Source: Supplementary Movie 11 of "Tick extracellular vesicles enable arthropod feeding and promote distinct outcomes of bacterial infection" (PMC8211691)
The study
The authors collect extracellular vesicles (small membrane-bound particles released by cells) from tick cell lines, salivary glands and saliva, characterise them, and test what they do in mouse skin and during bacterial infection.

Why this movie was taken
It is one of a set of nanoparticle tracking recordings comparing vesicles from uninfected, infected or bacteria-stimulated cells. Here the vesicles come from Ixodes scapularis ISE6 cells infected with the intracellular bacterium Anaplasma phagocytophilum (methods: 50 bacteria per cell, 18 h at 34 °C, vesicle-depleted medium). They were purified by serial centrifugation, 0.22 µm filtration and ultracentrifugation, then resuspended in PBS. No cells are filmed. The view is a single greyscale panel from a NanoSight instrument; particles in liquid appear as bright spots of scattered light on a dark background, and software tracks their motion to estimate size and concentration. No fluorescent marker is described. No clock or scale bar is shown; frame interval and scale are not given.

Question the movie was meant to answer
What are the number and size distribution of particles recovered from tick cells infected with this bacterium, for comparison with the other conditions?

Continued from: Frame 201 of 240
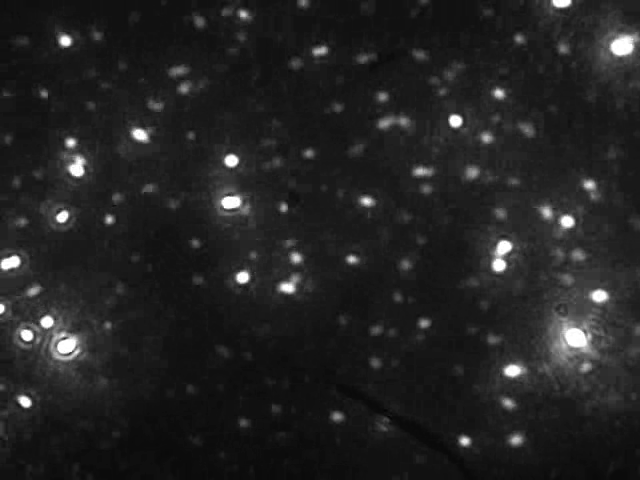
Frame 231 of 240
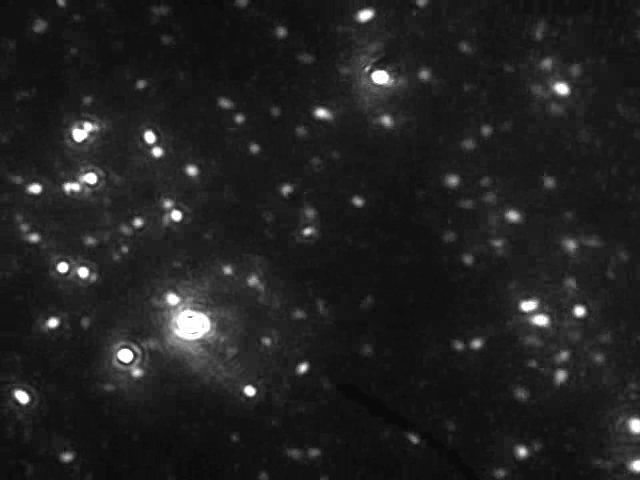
The vesicle suspension is still being renewed by flow, which carries out the old strong scatterers and brings in a new one that flares. It enters as a modest ringed spot, becomes compact, gains a broad halo within about five frames, then becomes speckled and finally ringed inside its saturated core. A probable irregular aggregate turning or moving through focus fits better than growth, and its glare now hides faint neighbours.

Among smaller particles, brief proximity remains the rule. An elongated three-lobed chain just upstream opens into two clear spots and a faint third. Downstream, two particles merge for several frames and then part, after which the trailing one fades; the survivor next draws close to a different particle ahead of it. This exchange of partners would look like one persistent pair in widely spaced frames, but it favours independent particles crossing in shared flow over a tether.

Two ringed particles near the centre close up, touch and leave one modest spot, while the ringed particle trailing them fades abruptly. Fading out of focus could explain both, so neither binding nor loss of vesicles is shown. Any effect of Anaplasma still requires comparison with uninfected samples.

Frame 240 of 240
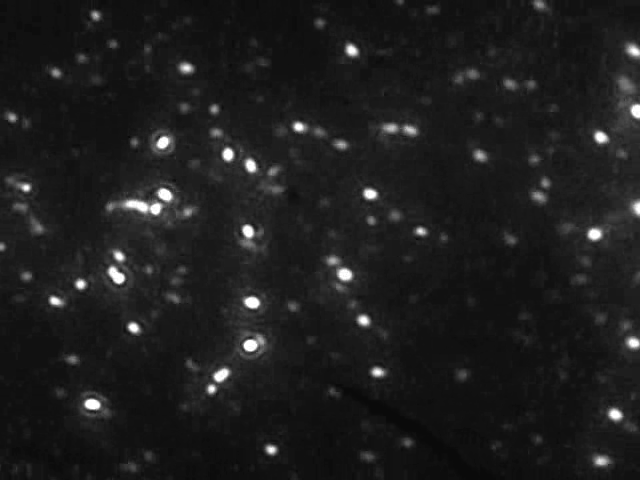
The vesicle suspension ends the recording still drifting, and its dominant scatterer has again shrunk to an ordinary-looking signal. It falls from a saturated source to a ringed core within two frames, then loses most of its halo while its neighbour above persists. No fragments appear, so tumbling or movement through focus remains likelier than breakup. The strong particle farther along the flow probably fades to a faint spot in the last few frames, again separating brightness from size.

Of the two ringed particles upstream, the leading one dims within about two frames and seems to move ahead as a faint spot, while its partner stays bright and round. They probably did not merge. When the bright one becomes two-lobed at the end, the second lobe has grown from a small spot newly seen at its flank, so a newcomer or movement through focus explains it better than a doublet turning. Above them, several spots join into a curved bar in the final step, leaving contact undecided.

Overall, the movie shows a heterogeneous, flowing population; whether Anaplasma altered vesicle output needs the tracked counts and comparison samples.

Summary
Tick cells release membrane vesicles by fusing multivesicular endosomes with their surface or by budding from it, and in animals generally these carry proteins and RNA to other cells. In mammalian cells the Anaplasma vacuole takes on multivesicular-body features and exploits exosome-release machinery [PMC9765717], so altered output is plausible. Release happened before filming. Here the purified particles, probably mostly vesicles, diffuse in PBS while bulk flow carries them along, steadily, at about 8 pixels per frame. About half the view is replaced by frame 43. Across the flow, particles spread in proportion to elapsed time and neighbours' steps are almost uncorrelated, as independent thermal motion predicts.

Particles repeatedly faded and brightened, probably by crossing the focal layer. Rare intense scatterers, probably irregular aggregates, flared and collapsed around frames 1–21, 73–104, 119–136, 151–168 and 219–232, too fast and reversibly for growth. Many close particles separated again (frames 15, 91, 106–109, 164–167, 223–225), favouring chance overlap. No particle could be shown to fuse, break up or respond to infection.

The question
Partly, and only qualitatively. One detection rule finds about 75 clear particles per view here, against about 26 in the paired uninfected recording and 19 in the Borrelia-stimulated one. That direction would fit greater recovery from Anaplasma-infected cells. But two other uninfected ISE6 recordings give about 3 and 13, so views cannot be compared without dilution and camera settings, and each is one recording. Strong scatterers also occur in the paired recordings, so they are not specific to infection.

Saturated spots diffuse about 30% more slowly than unsaturated ones, suggesting roughly 1.4 times the diameter, so the population is mixed in size; linking errors may inflate this difference. Brightness is only a weak guide, because focus, orientation and glare change it within frames. Size in nanometres needs frame interval, scale, temperature and viscosity, so I cannot give a concentration, modal size or distribution. Scatter alone does not prove that the particles are vesicles.

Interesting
First, intense scatterers recur although the preparation passed a 0.22 µm filter. Vesicles may have clumped during pelleting, or protein or bacterial fragments may persist; this method cannot distinguish vesicle aggregates from large vesicles [PMC3760643]. Cryo-electron microscopy, detergent treatment, Anaplasma immunolabelling and vesicle-free medium controls would help.

Second, these scatterers flare and collapse within a few frames, yet the six followed later in the movie wander across the flow less than ordinary long-lived particles on average, as larger bodies should. Irregular, tumbling aggregates are plausible, with moderate confidence: few tracks were available, and glare blurs position. Spherical beads of known size, filmed under the same flow, would test the optical explanation, and depolarised scattering would test shape.

Third, two-lobed spots are common, but none proves adhesion. The pair together in frames 95–104 then came apart, and the apparent pair before frame 231 had changed partners. The view holds more particles than the 20–60 advised for this method [PMC3760643], so chance overlaps are expected, and motion during exposure probably stretches spots along the flow. Spots 6–10 pixels apart are still about twice as frequent as chance predicts; rings or blur could split single particles, and weak adhesion is not excluded. Stopped-flow recording with a dilution series would separate these, and mixing two differently labelled vesicle batches would test association directly.

